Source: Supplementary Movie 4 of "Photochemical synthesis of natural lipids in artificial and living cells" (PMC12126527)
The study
The authors work on a light-driven chemical reaction in water meant to join two single-chain lipid precursors, an acrylate-modified lysophospholipid (1b) and an N-hydroxyphthalimide fatty ester (2b), into the two-chain phospholipid POPC. The reaction uses a photocatalyst dye (eosin Y), a reducing agent (BNAH) and green light. They ask what it does to lipid assemblies in the sample.

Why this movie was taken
It is a control. The mixture of 1b and 2b was kept in the dark, meaning without green light, over 30 min. The list of movies does not give the full mixture; a separate control is the one described as lacking eosin Y, so this one presumably contains it. There are no living cells. The view is a single greyscale panel, apparently phase contrast as in the paper's related glass-slide experiments (1–2 µL under a coverslip), with no fluorescent marker. No clock or scale bar is seen in the first and last frames; the frame interval is not given. The paper does not identify the individual spots and rings in view.

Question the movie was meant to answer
What, if anything, changes in the precursor mixture over 30 min without green light?

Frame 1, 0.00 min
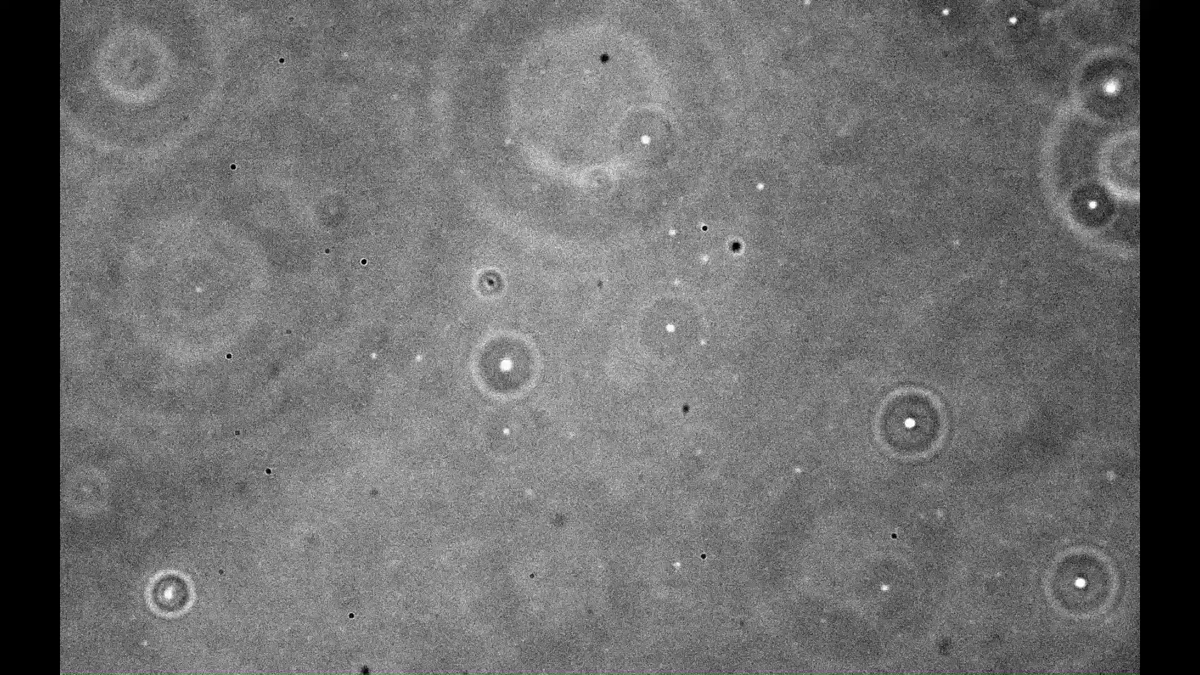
The system is a cell-free mixture of two precursors that are one bond-forming step away from a membrane lipid. The acrylate-modified lysophospholipid 1b has a large headgroup and a single chain, a shape that in other lysolipids favours micelles a few nanometres across. The ester 2b is mostly hydrophobic and probably sits within those micelles or in oily droplets that 1b coats. Under green light, excited eosin Y, with electrons from BNAH, would be expected to reduce 2b, which then loses CO2 and phthalimide to leave an alkyl radical that adds to the acrylate. The two-chain product, POPC, is nearly cylindrical and packs into bilayers, so vesicles could form. This control withholds the light, testing whether the mixture reorganises by itself.

At the start, the precursors show no obvious membrane architecture: the field holds sparse, separate compact bodies and no clear thin-walled vesicles, tubes or networks. The bright points centred in evenly spaced halos, such as the two in the close-up, are probably small droplets or aggregates lying out of focus, their rings being diffraction rather than membranes. The small dark specks could be other droplets, or dirt. Micelles would be too small to see, so the smooth background neither shows nor excludes them.

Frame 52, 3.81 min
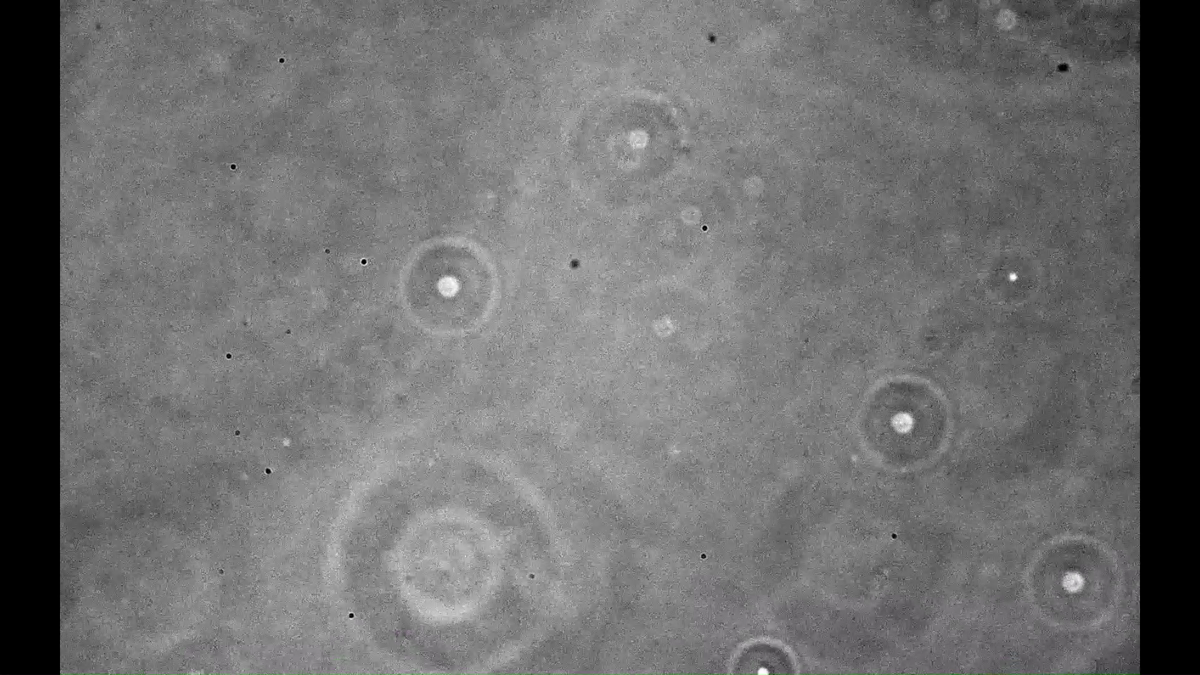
Kept dark, the precursors do not visibly build membranes over these four minutes; the bodies only move and stick. Several hold their positions relative to one another, so they are probably adhered to one glass surface. Their bright centres and halos change together: they blur sharply between about 0.4 and 0.7 min, partly recover by 0.75 min, then broaden slowly to 3.81 min. That fits a focal shift better than growth, since separate droplets would hardly swell in step, still less shrink back within seconds.

One droplet or aggregate, in view left of centre from the start, wanders for about a minute and a half, its centre flipping between dark and bright as it crosses focus. By 1.57 min it stops, and it then stays put with a halo matching its fixed neighbours', so it has probably attached at their level. Other bodies come and go, including the source of the large blurred rings, carried by diffusion or flow at other depths. None clearly fuses, divides or sprouts a tube.

The earlier note left the dark specks open: many keep their exact place and sharpness while the adhered bodies shift and blur, so those are probably dirt in the optics. Other dark specks move and belong to the sample. Chemistry below optical resolution remains untested here.

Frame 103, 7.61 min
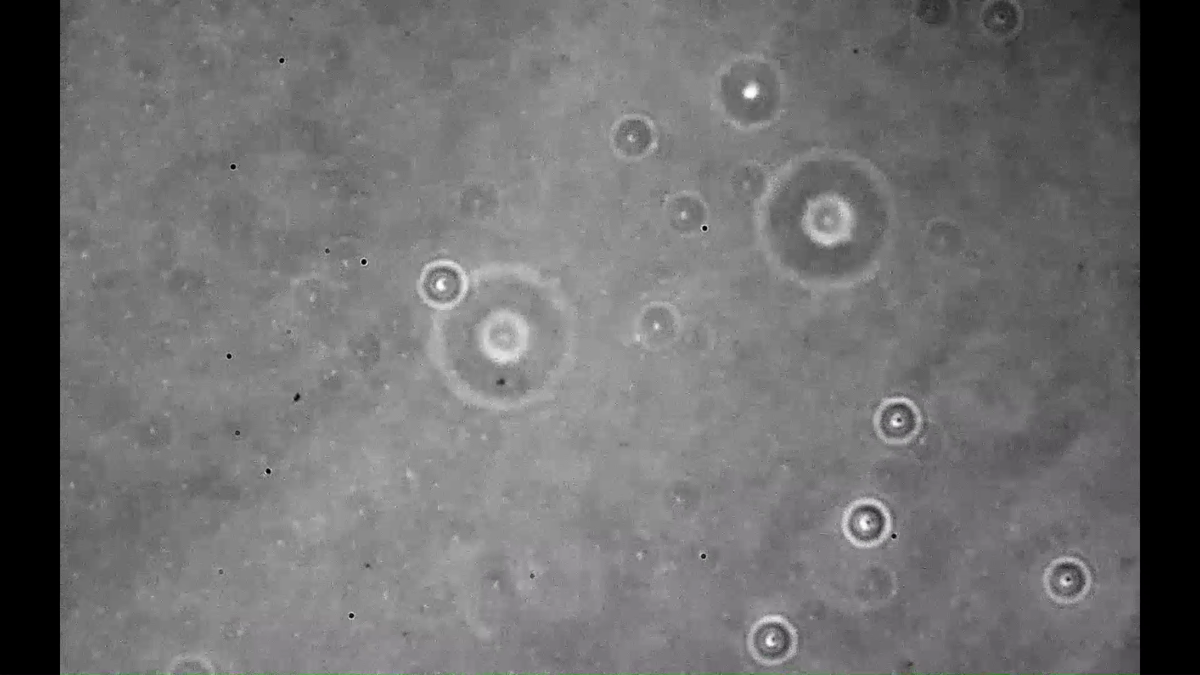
In the dark, the mixture still builds no clear membranes; droplets or aggregates keep drifting, and two more attach to glass. The body that entered at the lower edge is fixed by 3.96 min, its halo then matching those of its adhered neighbours. A second wanders at the lower right from about 4.9 min, flipping between dark- and bright-centred as it crosses focus. It is still moving at 7.01 min, then holds one place from 7.09 to 7.61 min with the neighbours' halo size, so it has probably settled too.

The abrupt change between 6.79 and 7.01 min is probably refocusing. All adhered bodies keep their places while their halos shrink together by about half, reversing the earlier broadening and supporting that reading. Many tiny points appear in the same step and fade at about 7.54 min, when the adhered halos tighten once more, so they are more likely a fine particle layer near the glass brought briefly into focus than a burst of new assemblies.

The large-haloed bodies drift at other depths; where one halo overlaps an adhered body, that is projection, not fusion. The dark-centred rings are not evidence of vesicles.

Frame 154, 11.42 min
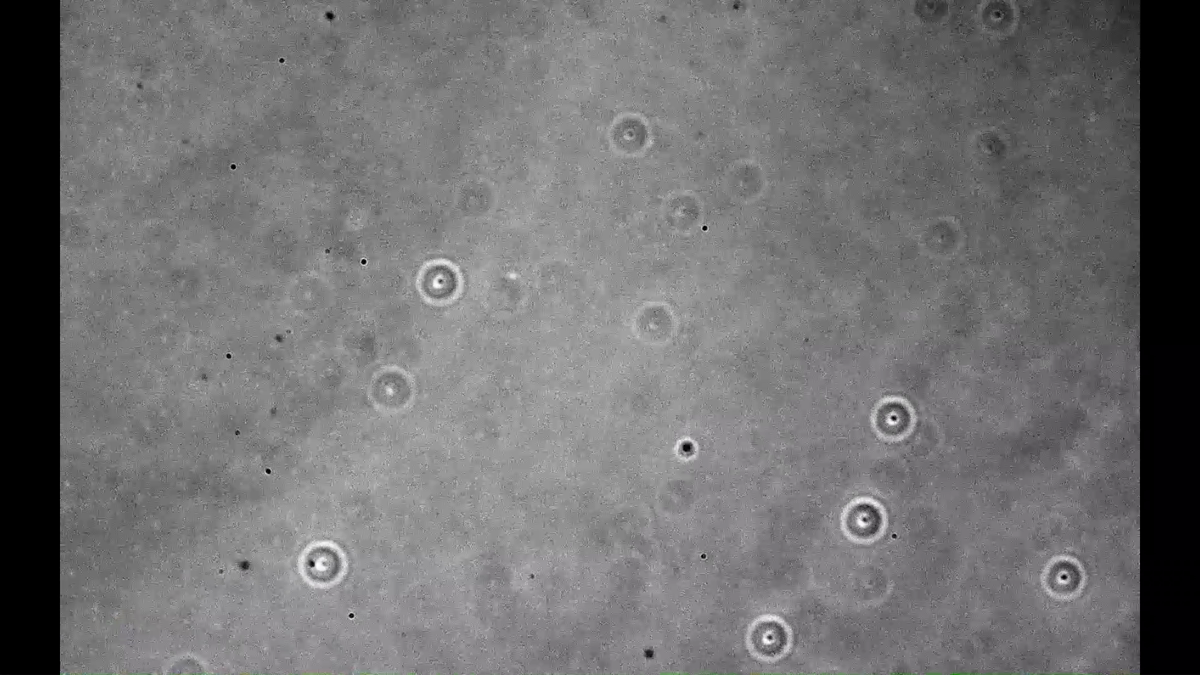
In the dark, the mixture still reorganises only by transport and sticking, and the glass probably gains two more droplets or aggregates. Both wander through the lower left before they lodge. The smaller, in view there by about 8.5 min, turns compact and dark-centred at 10.07 min, and by 10.22 min it sits near an adhered body with a bright centre and a halo, unchanged at 11.42 min. It probably crossed the focal plane and lodged on the surface rather than swelled. The larger, strong-haloed one comes in from the lower edge at about the same time, drifts toward mid-field and back while its halo repeatedly collapses to a glaring point and reopens, and from 11.27 to 11.42 min holds one place with a halo like the established ones. Those few seconds make attachment likely rather than proven. All the strongly haloed bodies already fixed at 7.61 min hold their places.

The large-haloed bodies pass over or leave, one overlapping an adhered body at 8.21 min without altering it. More mobile dark specks follow from 9.55 min, perhaps similar bodies at other depths. None visibly fuses or forms a clear vesicle, so deposition alone can add bodies without light.

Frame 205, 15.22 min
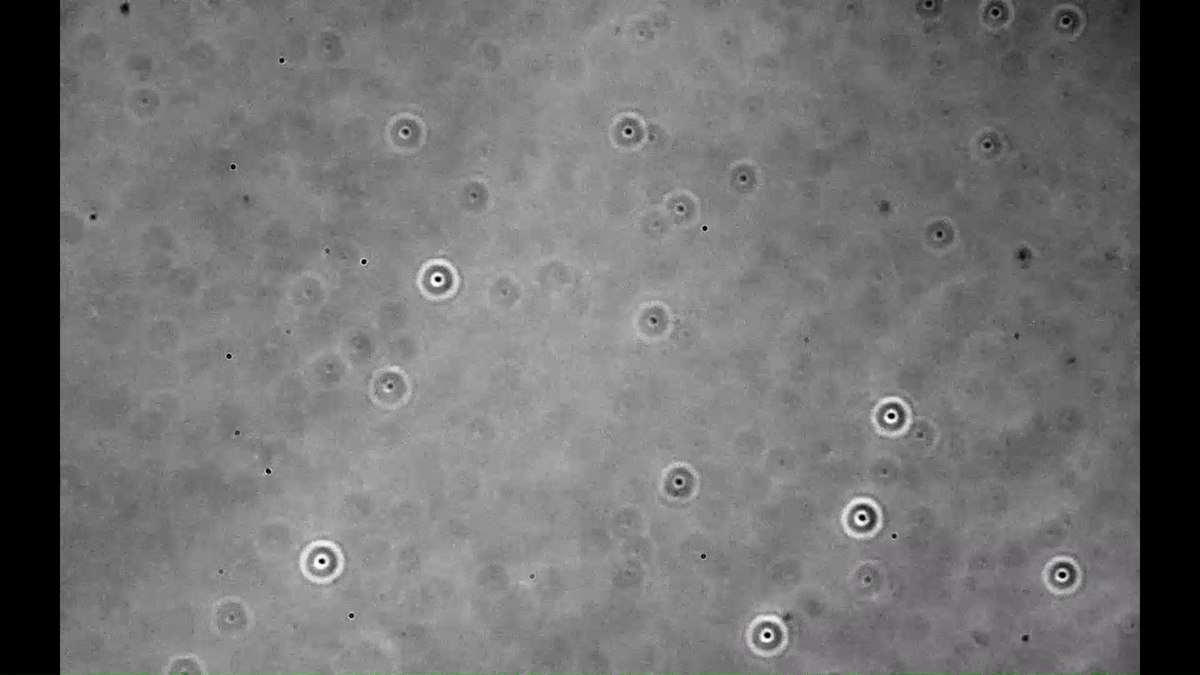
In the dark, the mixture keeps delivering droplets or aggregates to the glass without building visible membranes. At least four more probably stick: two by 12.09 min, in the upper left and below centre, one in the lower left by 13.96 min and one at the upper right by 14.40 min, all staying put afterwards. The one below centre is probably the compact body that was drifting just above that spot at 11.42 min. The lower-left one passes from a compact dark body at 13.81 min to a faint haloed one at 13.96 min, as expected for a body coming to rest out of focus. The strong-haloed lower-left body also holds its place throughout, confirming that it has probably attached.

Another dark body, at the right, stays fixed from 12.69 min without a matching halo, perhaps attached at a different depth. Other dark bodies still pass through.

Adhered bodies turn from bright- to dark-centred and their halos tighten together, while fainter neighbours become clearer; that is probably focal drift, not a change in composition. None visibly fuses. Rising numbers on glass therefore do not by themselves indicate lipid synthesis.

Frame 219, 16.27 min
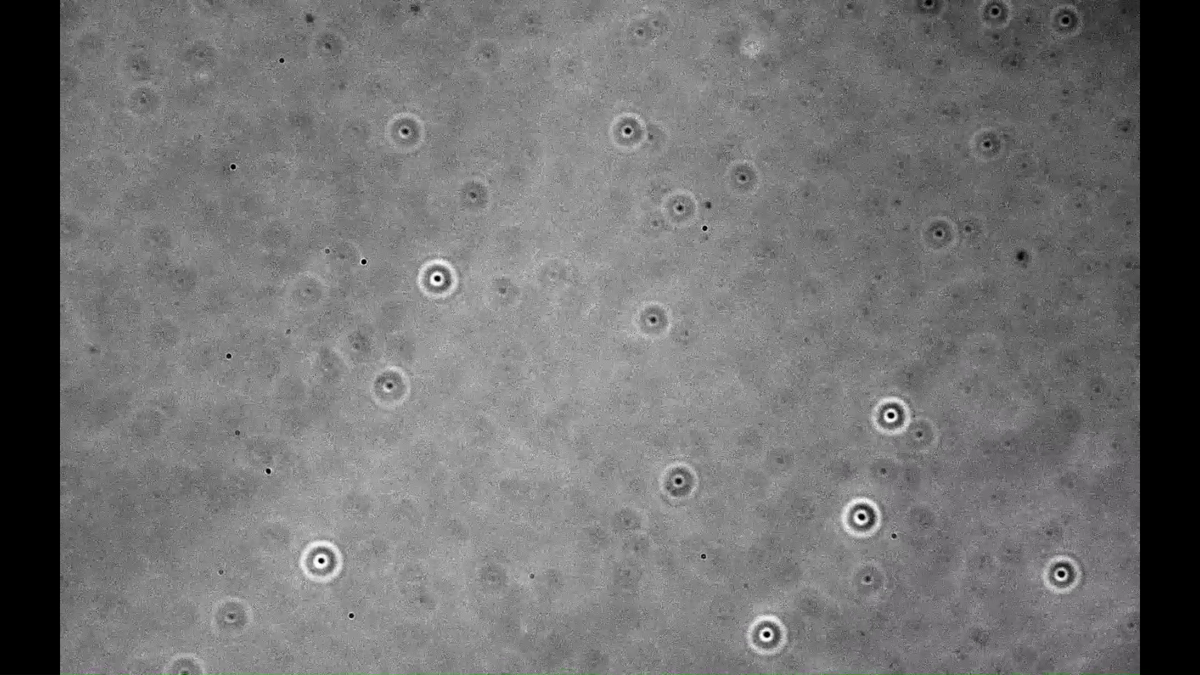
In the dark, the mixture gains probably one more attached droplet or aggregate but still no visible membrane. A small, dark-centred body turns up beside an adhered one at the upper right by 15.75 min and keeps the same spacing through 16.27 min, so it has probably stuck to the glass as a separate neighbour. Another dark speck lies beside an adhered body above centre from 16.12 min, too briefly to call attached.

The fixed dark body at the right shows that proximity alone does not cause merging: a second body lies next to it at 15.37 min and is gone by 15.60 min, leaving it in place. They may simply have been at different depths. Brief bright spots are probably mobile bodies seen at another focal level.

Faint small points become clearer, mainly at the right, while established halos tighten slightly. Continued focal drift onto a fine particle layer explains both, although new small aggregates cannot be excluded.

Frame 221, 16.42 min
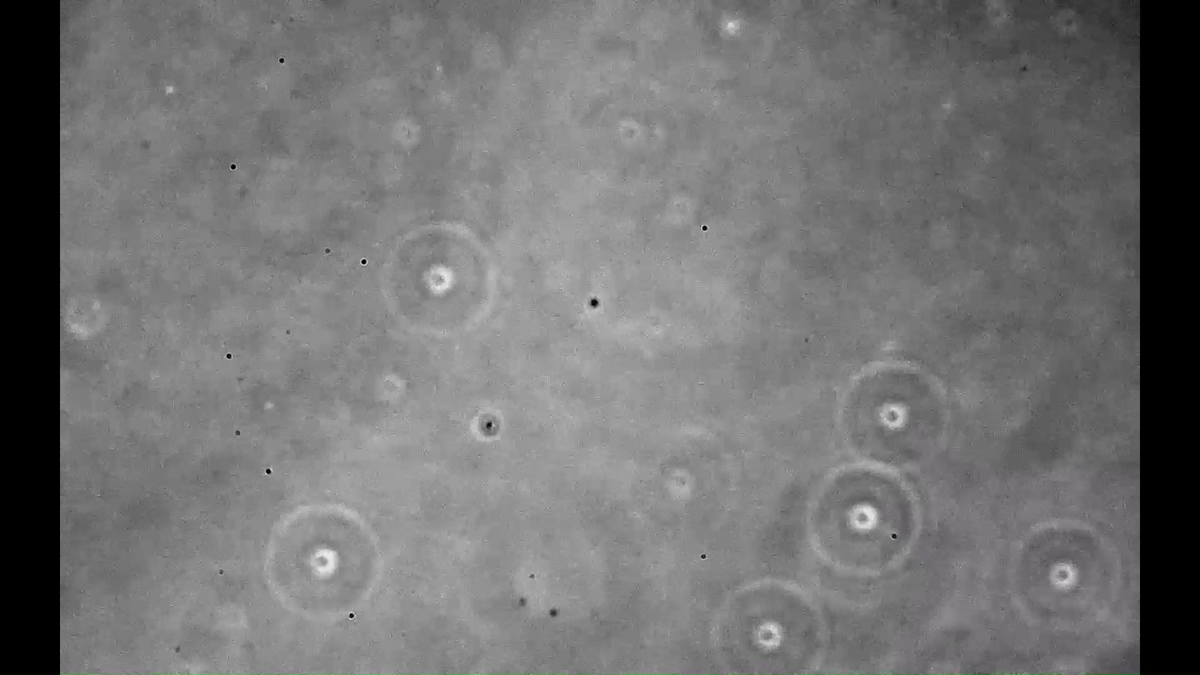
The precursors probably stay as they were in the dark; what changes in these nine seconds is the depth being viewed. All the strong-haloed adhered bodies hold their places while their halos widen together and their centres turn from dark to bright, then to small rings. Unconnected droplets or aggregates would hardly swell in unison, so this is refocusing, not vesicle formation.

At 16.34 min a carpet of tiny bright points fills the field, and by 16.42 min it is gone, repeating the brief appearance near 7 min. That strengthens the case for a fine particle layer at or near the glass, though not its identity. Several close neighbours there resolve as separate points, including the recent arrival at the upper right, so contact has not visibly merged them.

At 16.42 min weaker bodies nearly vanish while stronger ones persist, probably because they are larger or more refractile. Two compact dark bodies near the centre are probably suspended at the new depth rather than newly formed.

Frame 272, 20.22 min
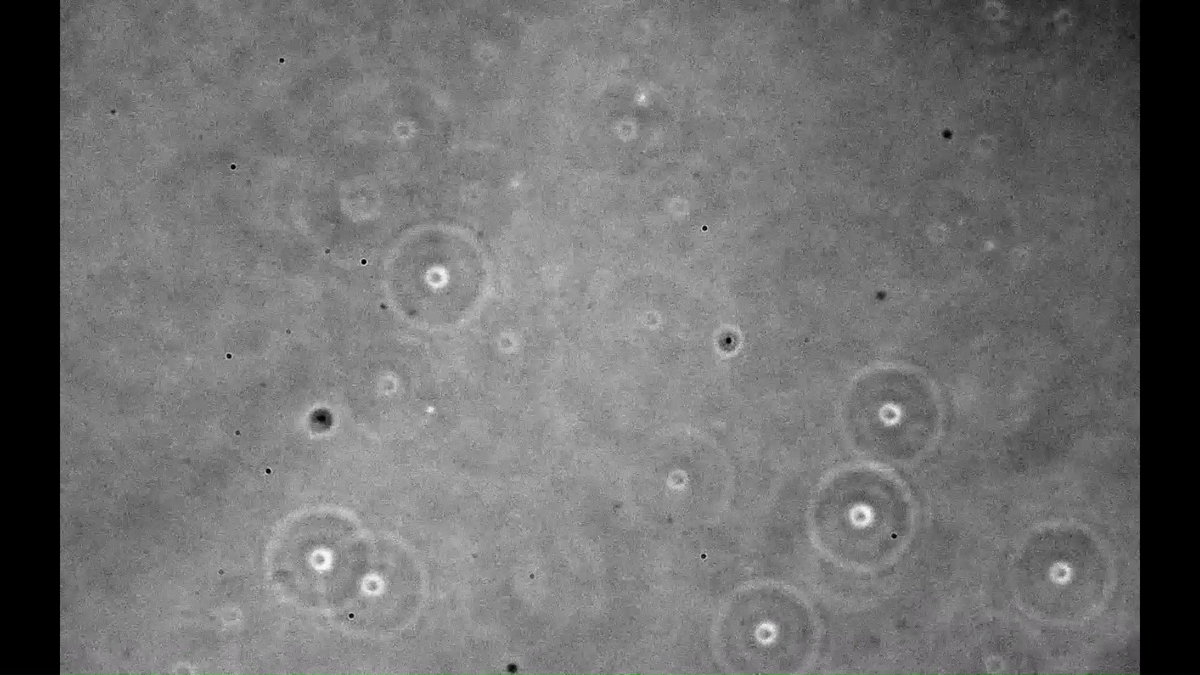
Without green light, the mixture still only delivers droplets or aggregates to the glass. Probably two more attach. A compact dark body suspended near the centre at 16.42 min wanders, brightens and fades to a faint spot that is fixed left of centre from 17.01 min. Another lodges beside the strong-haloed one at the lower left. Shortly before, it meets a second mobile body: the two overlap at about 18.4 to 18.6 min and are apart again by 18.81 min, so this close encounter produced no merging, though they may have been at different depths. One then becomes a small ringed body, and by 19.25 min it has a ring-shaped centre and broad halo like its fixed neighbour's and stays put through 20.22 min. Such a fast change across many diameters fits a body settling out of focus onto the adhered layer, not growth. The pair's halos overlap, but their centres remain separate, so no merging is visible.

A large, blurred body drifts over the faint newcomer at 18.96 min and is gone by 19.55 min, leaving it unchanged; the two were probably at different depths. The larger dark body at the left, probably the other partner of the 18.4 min encounter, is still moving at 20.22 min, and its solid-looking centre gives no sign of a thin vesicle wall.

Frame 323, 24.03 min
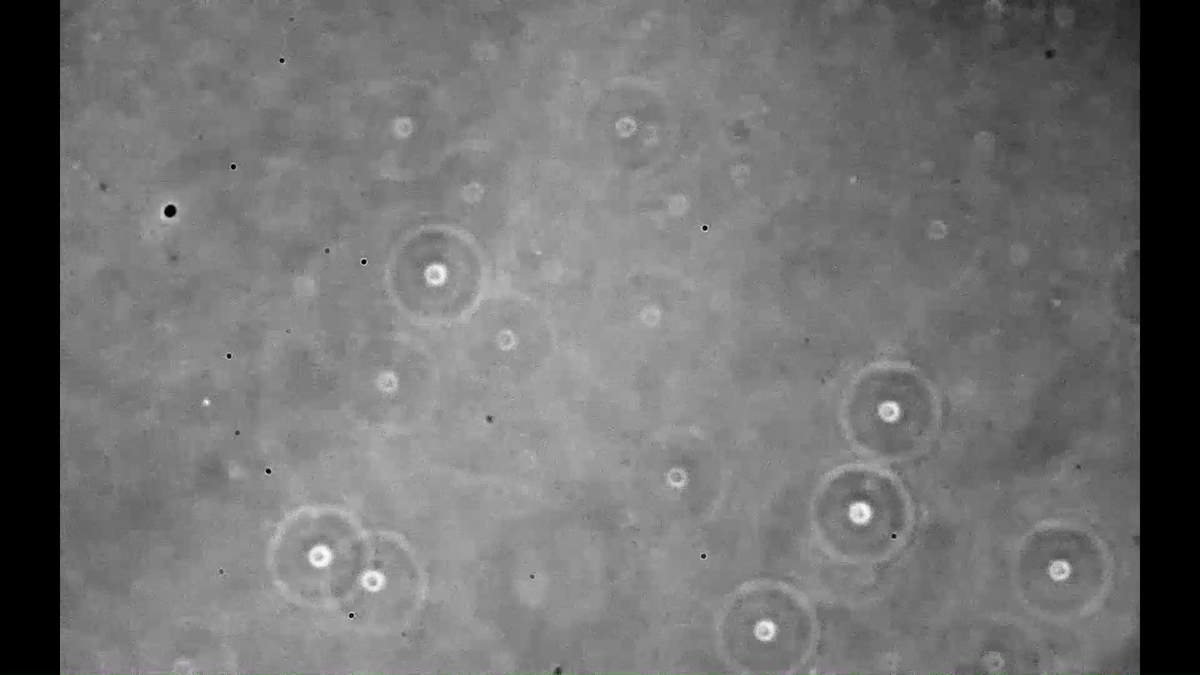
Without green light, the mixture shows transport but little further deposition, and still no visible membrane. All seven strong-haloed bodies stay on the glass with none added, including the newcomer in the lower-left pair, whose centre remains separate from its neighbour's. A faint spot beside the adhered body above centre recurs from about 22 min and may be another small attachment.

In the left half, at least two droplets or aggregates wander, switching between dark and bright centres within about 10 seconds. Such rapid, reversible changes fit bodies moving through the focal plane better than filling, emptying or chemical conversion. One lies against the faint fixed body at 22.09 min; by 22.76 min that body is alone and unaltered, so apparent contact produced neither capture nor fusion, though they may have been at different depths. Adhered halos tighten slightly together by 24.03 min, probably focal drift again.

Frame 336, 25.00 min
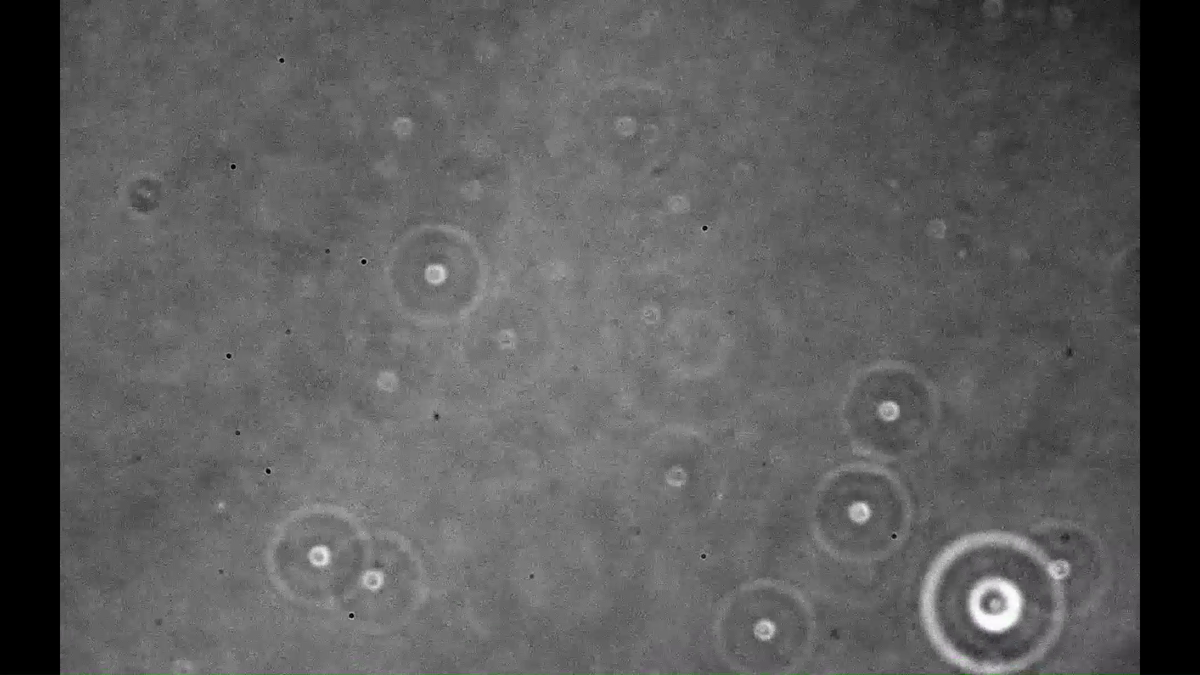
In the dark, transport still dominates: a droplet or aggregate, probably larger or more refractile than those on the glass, enters beside the adhered body at the lower right. Its halo appears at the lower edge by 24.18 min and then tightens as it moves further into view. The adhered bodies' halos stay nearly constant, so this is not refocusing. The newcomer is probably moving toward the focal plane; real shrinkage or loss of material would be hard to reconcile with so fast and orderly a change. By 25.00 min its halo crosses the adhered body, which stays put with a separate centre, so no fusion is visible. It is still moving, and attachment is unproven.

At the left, a wandering body swings between dark and bright centres within about 10 seconds, supporting repeated movement through focus over chemical change. A faint, blurred body passes near the centre from 24.85 min. All seven strong-haloed bodies remain attached, and no clear vesicle or tube forms.

